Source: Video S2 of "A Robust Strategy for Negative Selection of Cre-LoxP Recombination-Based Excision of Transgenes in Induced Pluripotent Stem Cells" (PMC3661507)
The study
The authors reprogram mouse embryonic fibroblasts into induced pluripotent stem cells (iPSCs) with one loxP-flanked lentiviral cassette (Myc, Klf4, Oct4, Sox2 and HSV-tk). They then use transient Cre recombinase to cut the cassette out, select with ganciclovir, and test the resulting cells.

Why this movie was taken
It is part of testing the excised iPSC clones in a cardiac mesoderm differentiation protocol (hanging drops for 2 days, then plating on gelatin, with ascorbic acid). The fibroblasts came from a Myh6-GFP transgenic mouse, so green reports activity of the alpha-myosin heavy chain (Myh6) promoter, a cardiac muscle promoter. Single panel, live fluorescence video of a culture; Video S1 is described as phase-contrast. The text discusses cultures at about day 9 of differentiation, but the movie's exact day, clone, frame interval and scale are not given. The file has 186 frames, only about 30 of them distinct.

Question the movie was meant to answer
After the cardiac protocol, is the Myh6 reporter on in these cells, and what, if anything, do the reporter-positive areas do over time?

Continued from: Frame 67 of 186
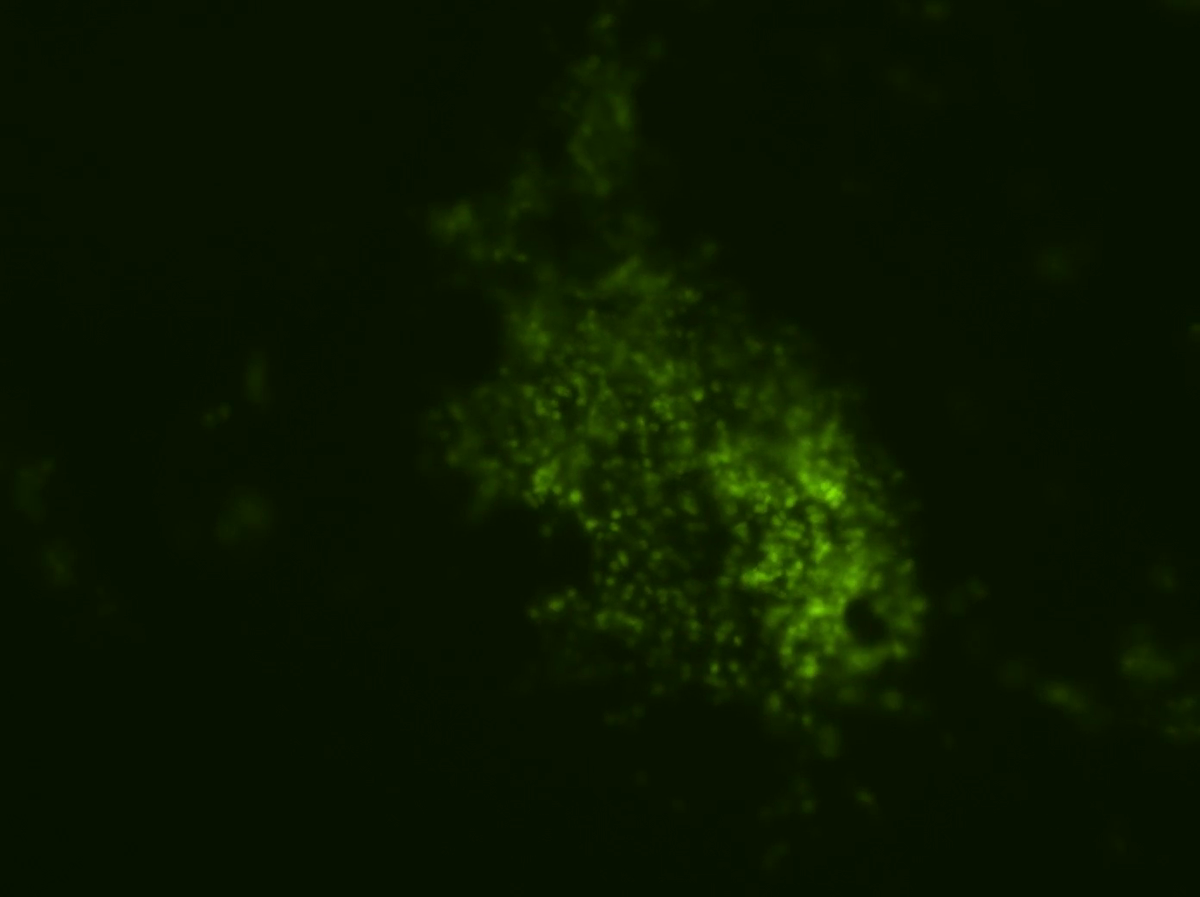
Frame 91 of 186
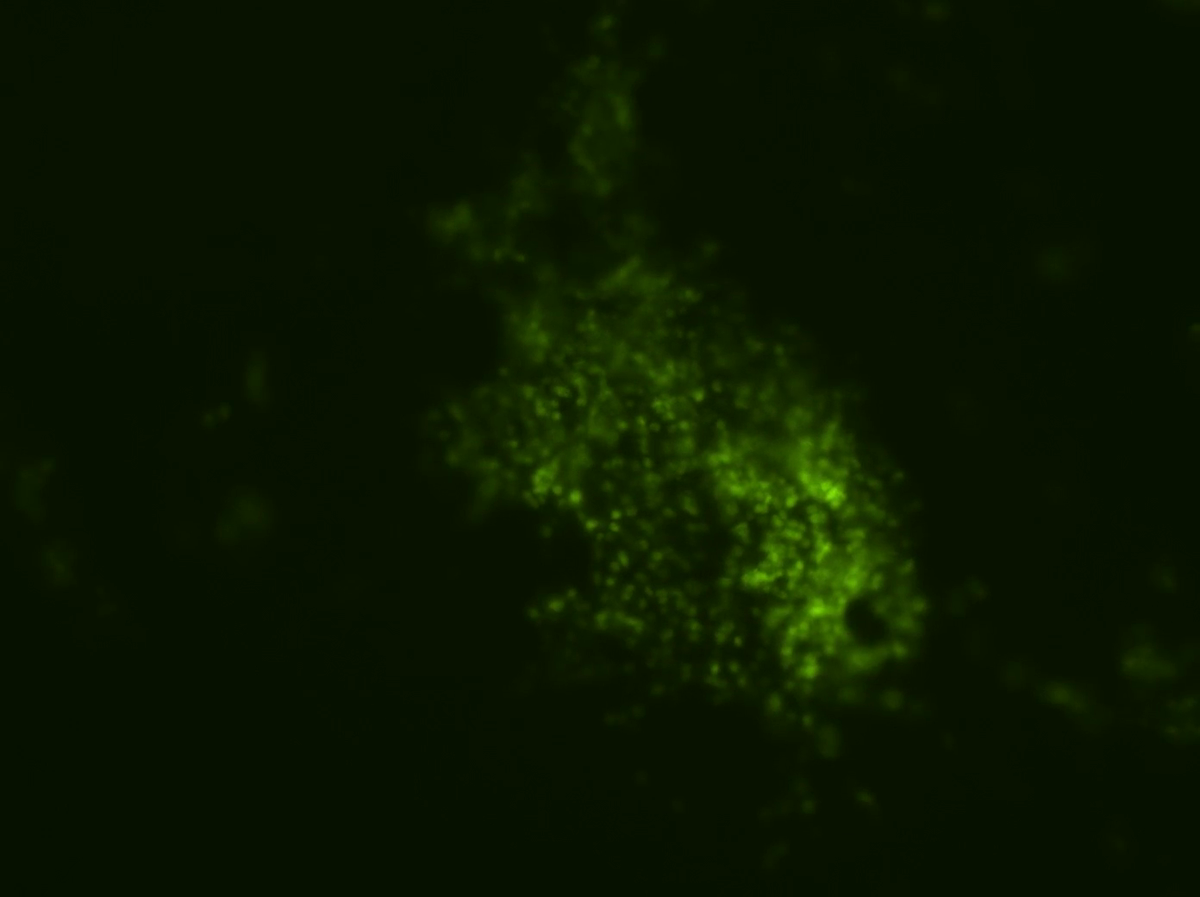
The Myh6-GFP patch has returned to mechanical rest, and its cells hold the arrangement they recovered after the second probable contraction. The bright group above the unlabelled gap, the gap's rim and the compact cells between them all keep their places throughout, and none of the dense-flank cells becomes drawn out sideways again.

Coming back to the same layout after two shortenings suggests an elastic tissue anchored to its substrate and neighbours, rather than cells that are crawling or rearranging. This second pause is roughly as long, in frames, as the one after the first contraction. That fits a slow spontaneous beat with a long diastole, in which a pacemaker-like cell is probably drifting back toward its firing threshold, but only a third contraction at a similar spacing would support a regular rhythm. The reporter pattern is unchanged, so there is no sign of further cells switching on the promoter.

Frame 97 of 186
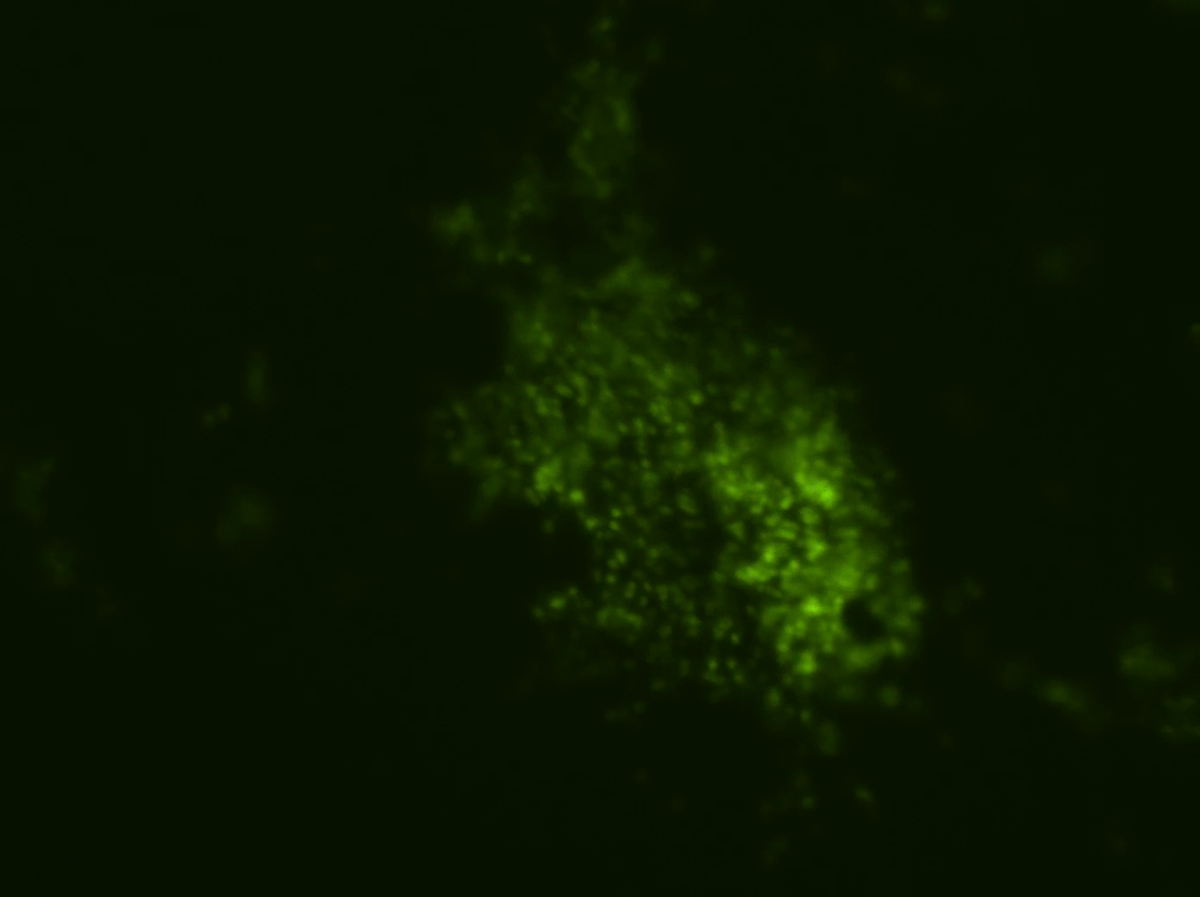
The whole Myh6-GFP patch contracts a third time, and this is the largest shortening so far. The bright group above the unlabelled gap and the cells along the nearby outer margin move together toward the speckled region, the gap follows about half as far, and the far speckled cells move toward the flank. Cells at the narrow end farthest from the gap are drawn in as well, so all sides converge and the patch loses about 3% of its area. The tissue is deforming rather than drifting.

The larger size need not mean a stronger beat; this image may simply lie closer to the peak. The speckled region beside the flank again shortens most, about 4%, and the cells around the gap least, so the bright flank is partly carried inward by shortening next to it. Dense GFP therefore does not mark the place of strongest contraction.

This contraction follows the second by nearly as many frames as the second followed the first, which supports a regular, spontaneous rhythm, probably set by pacemaker-like cells and spread through gap junctions. Only about one distinct image falls every six frames, so brief beats could be missed and the true rate is unknown.

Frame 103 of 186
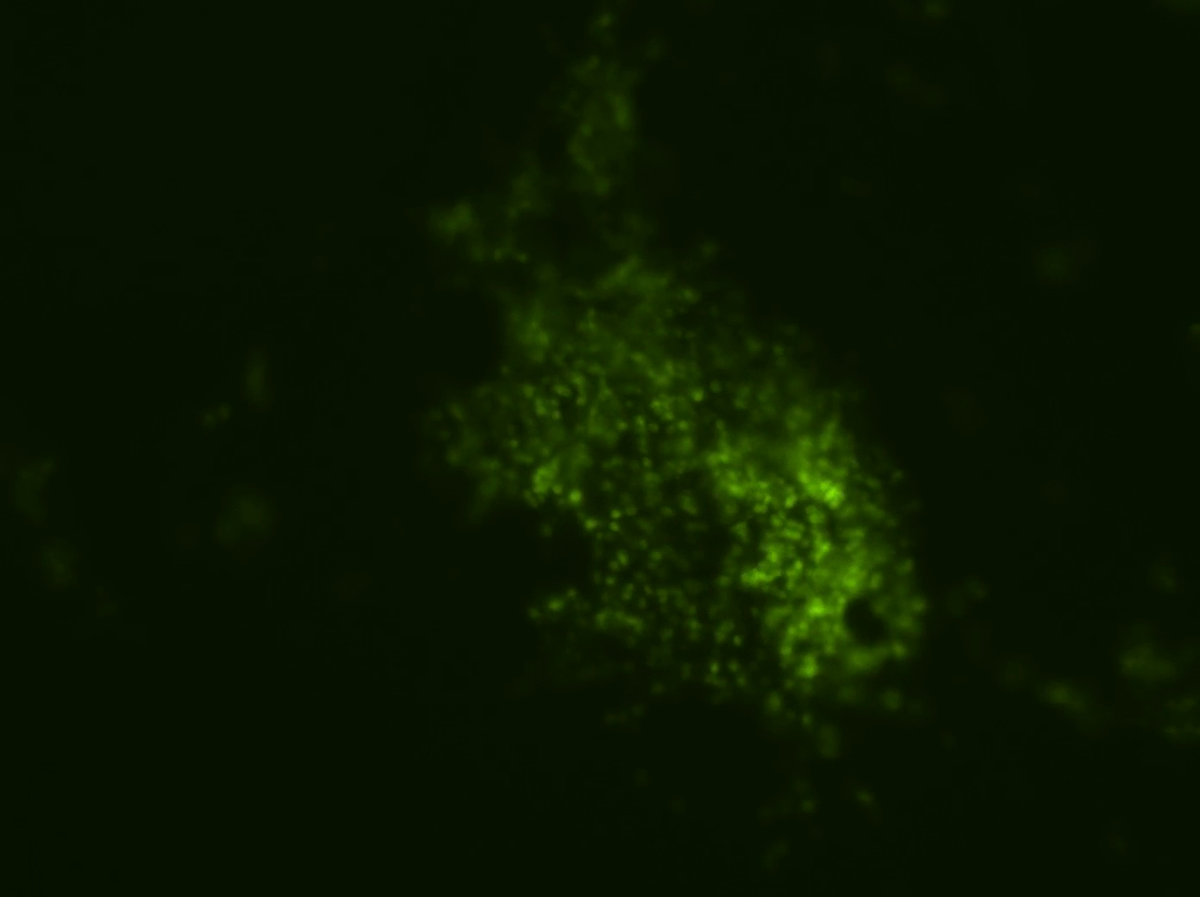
The Myh6-GFP patch is relaxing from its third contraction and lengthens across its whole extent. The bright group above the unlabelled gap moves back toward the outer margin, the gap and its rim follow by about half as much, and the dense cells between them separate into compact spots again. Cells at the opposite edge of the speckled region move the other way, so the two sides spread apart. Stage drift would carry both sides in one direction. About an eighth of the contraction is left.

What remains is greatest at the narrow end farthest from the gap, as in the earlier relaxations, so this end again recovers last. A fixed order from beat to beat suggests a stable path of activation or a stable difference in local relaxation, although GFP cannot tell which.

Three contractions, each followed by recovery, at similar frame spacing make spontaneous rhythmic beating the strongest reading. Myosin detachment after calcium removal, with elastic recoil, would explain the return, but neither is reported by GFP. The return occurs between two distinct images, so relaxation speed cannot be measured.

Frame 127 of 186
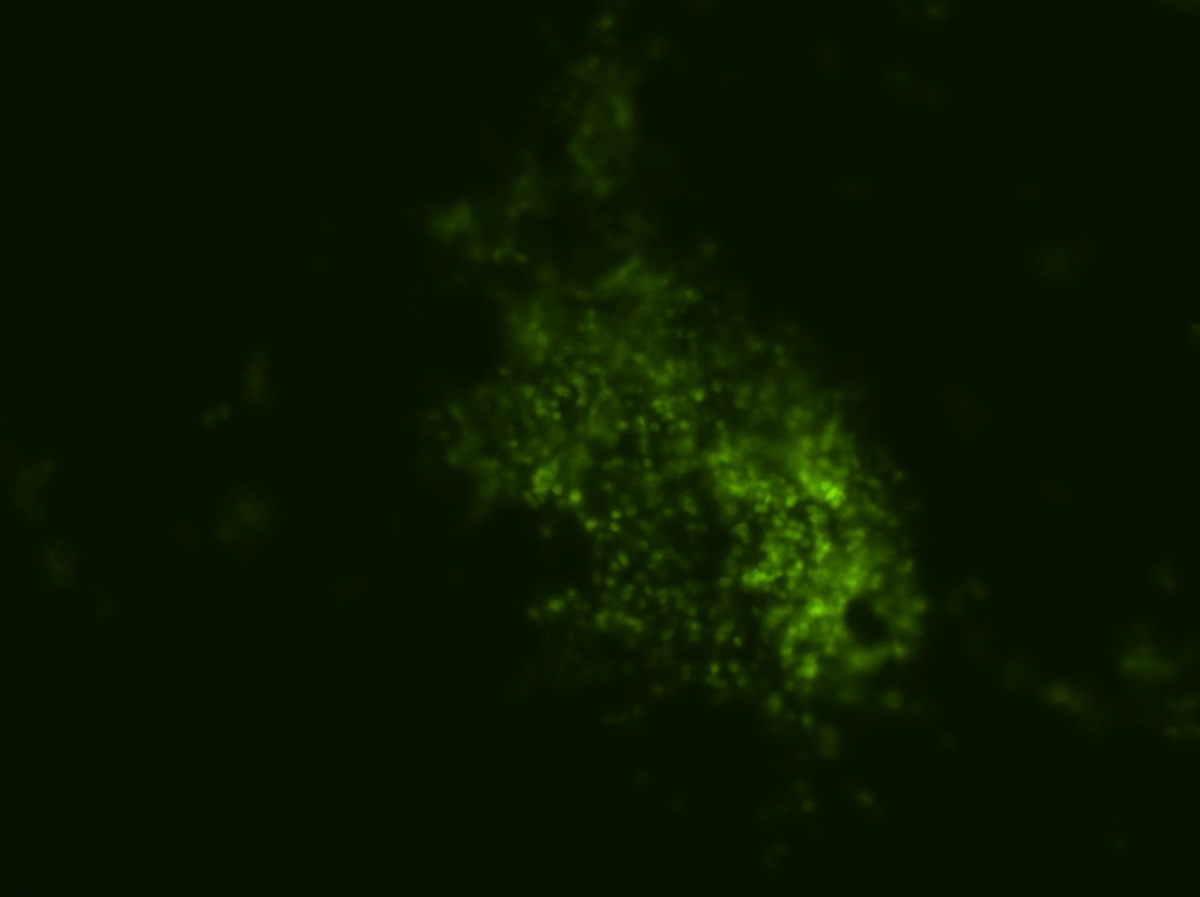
The Myh6-GFP patch is resting again after its third contraction, and its cells show no visible shortening. The bright group above the unlabelled gap, the gap's rim and the compact cells between them all keep their places. The speckled cells on the opposite side and those at the narrow end also stay put, so the outward movement of relaxation has stopped everywhere. The whole patch has settled at the same resting length as before, as expected of joined, anchored tissue.

This pause has so far lasted about as many frames as the one after the second contraction, which fits a steady beat. Pacemaker-like cells are probably depolarising toward threshold while calcium stays low in their neighbours, though neither is reported here. If the rhythm holds, a fourth contraction should come soon; a much longer pause would argue against regularity. A brief twitch between the few distinct images could still have been missed.

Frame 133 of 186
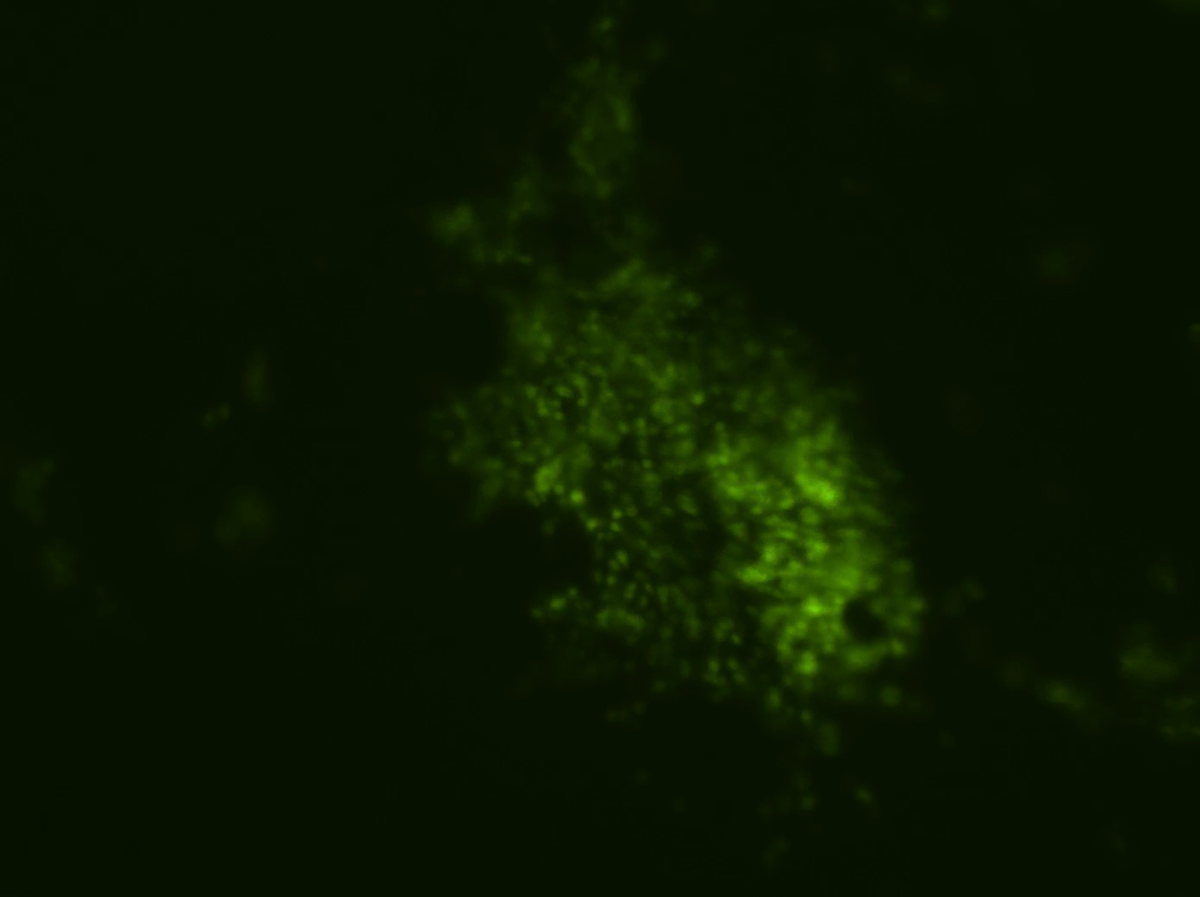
The Myh6-GFP patch is contracting a fourth time, as the earlier notes predicted for a regular rhythm. The bright group above the unlabelled gap moves inward toward the speckled region, the gap follows by about two thirds as much, and the cells at the far speckled edge move toward the flank, so the sides converge again. The patch loses about 2.5% of its area. The speckled region beside the flank shortens most, while the narrow end farthest from the gap has shortened little, which matches the first contraction and suggests that this image too was caught before the beat reached that end.

The second contraction came 42 frames after the first, and the third and fourth each came 36 frames after the one before. With images six frames apart this suggests that a stable pacemaker-like group drives the patch, although extra beats could still be missed.

Flank cells are drawn into sideways streaks and lower speckled cells into diagonal ones. Defocus would blur them evenly, and the streaks follow each region's own movement, so motion during exposure is more likely. Their different directions reflect cells converging on a common middle.

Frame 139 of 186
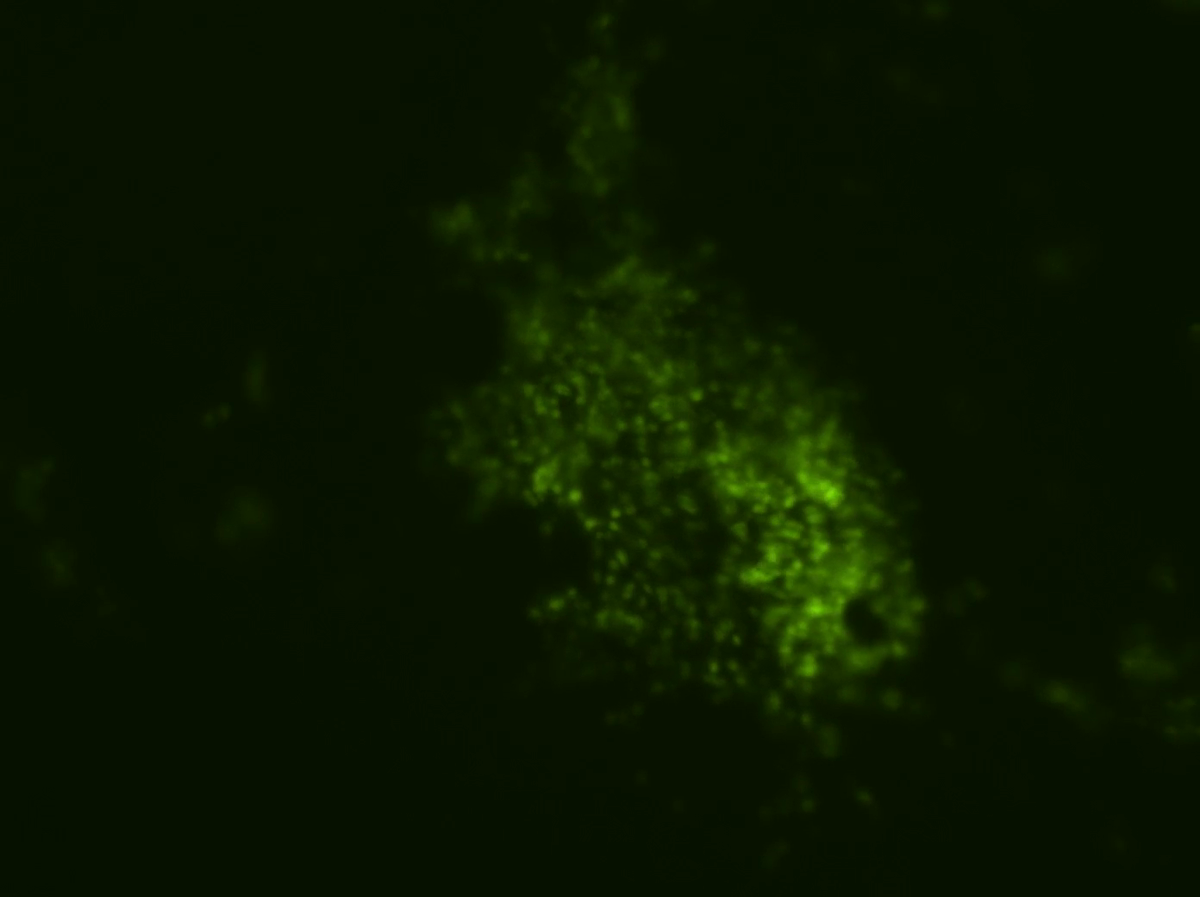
The Myh6-GFP patch is relaxing from its fourth contraction but is only part-way back. The bright group above the unlabelled gap has moved more than half of the way toward its resting place at the outer margin, the gap and its rim have followed, and the speckled cells on the opposite edge have moved away from the flank. Most of the dense cells change from sideways streaks to compact spots, and lower speckled cells lose their diagonal streaks. A focus change could sharpen the cells but would not make opposite sides spread apart.

The narrow end farthest from the gap does the reverse: it is now more shortened than at the last image, while the flank has almost regained its length. The first relaxation showed the same pattern. The repeat makes a late or prolonged contraction at this end much more convincing than chance blur.

The cells just above the gap still look smooth, so they may lie out of focus. The GFP pattern is otherwise unchanged, and its reporter cannot show whether calcium removal is driving this return. Four contractions, three with full recovery and this one recovering, now support sustained, rhythmic beating.

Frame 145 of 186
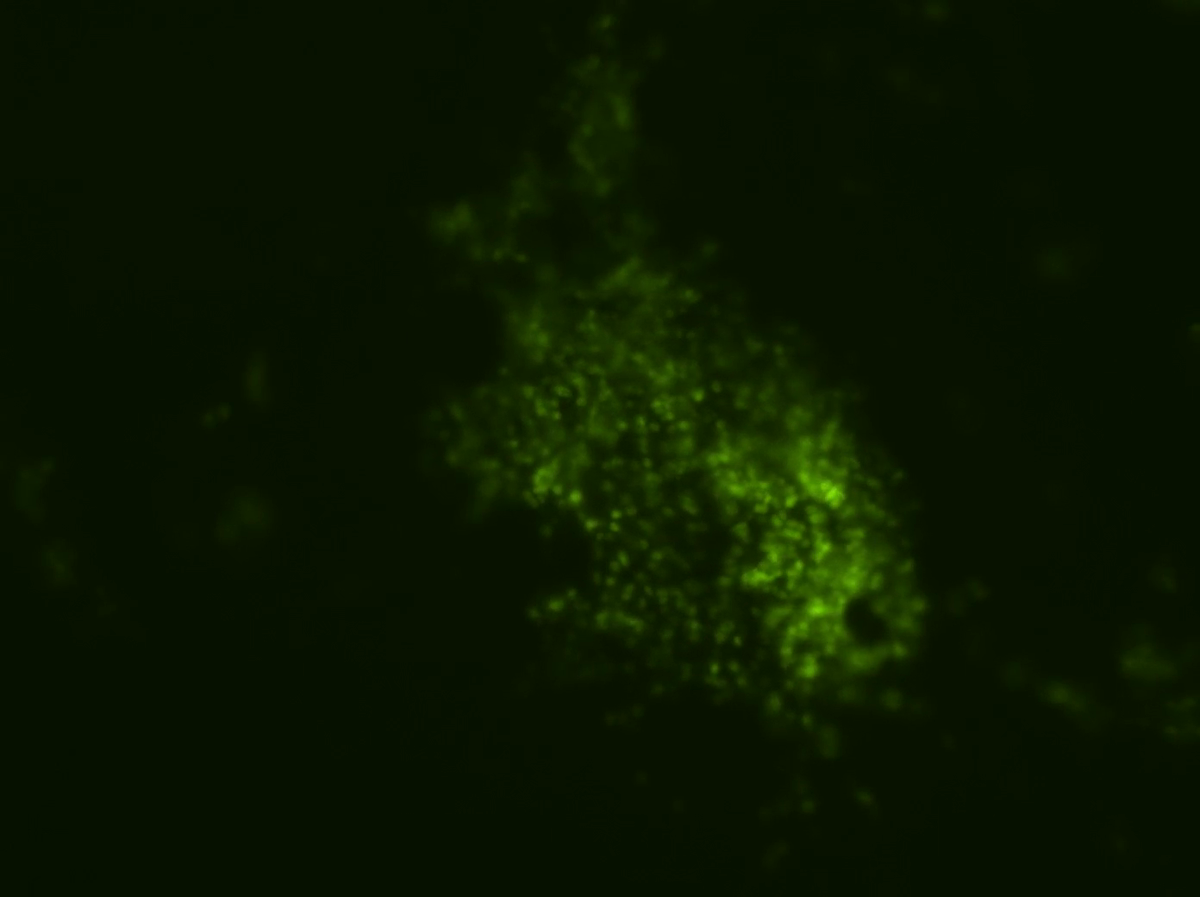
The Myh6-GFP patch finishes its fourth relaxation and enters rest. The bright group above the unlabelled gap moves the remaining distance toward the outer margin, the gap and the speckled cells return as well, and the narrow end farthest from the gap, still shortened at the last image, lengthens to rest. Only a few percent of the contraction is left, and the cells between the bright group and the gap become crisper, separate spots.

The first contraction also took two images to recover, so relaxation lasts longer than one image interval when it is caught early. In cardiac muscle generally, the last cross-bridges detach as calcium falls, while stretched titin and matrix restore resting length; GFP reports neither.

The cells just above the gap still look smooth although the flank has nearly stopped moving. Thick tissue lying out of focus there is more likely than incomplete relaxation. If the rhythm holds, these cells should now stay quiet for some time before a fifth contraction.

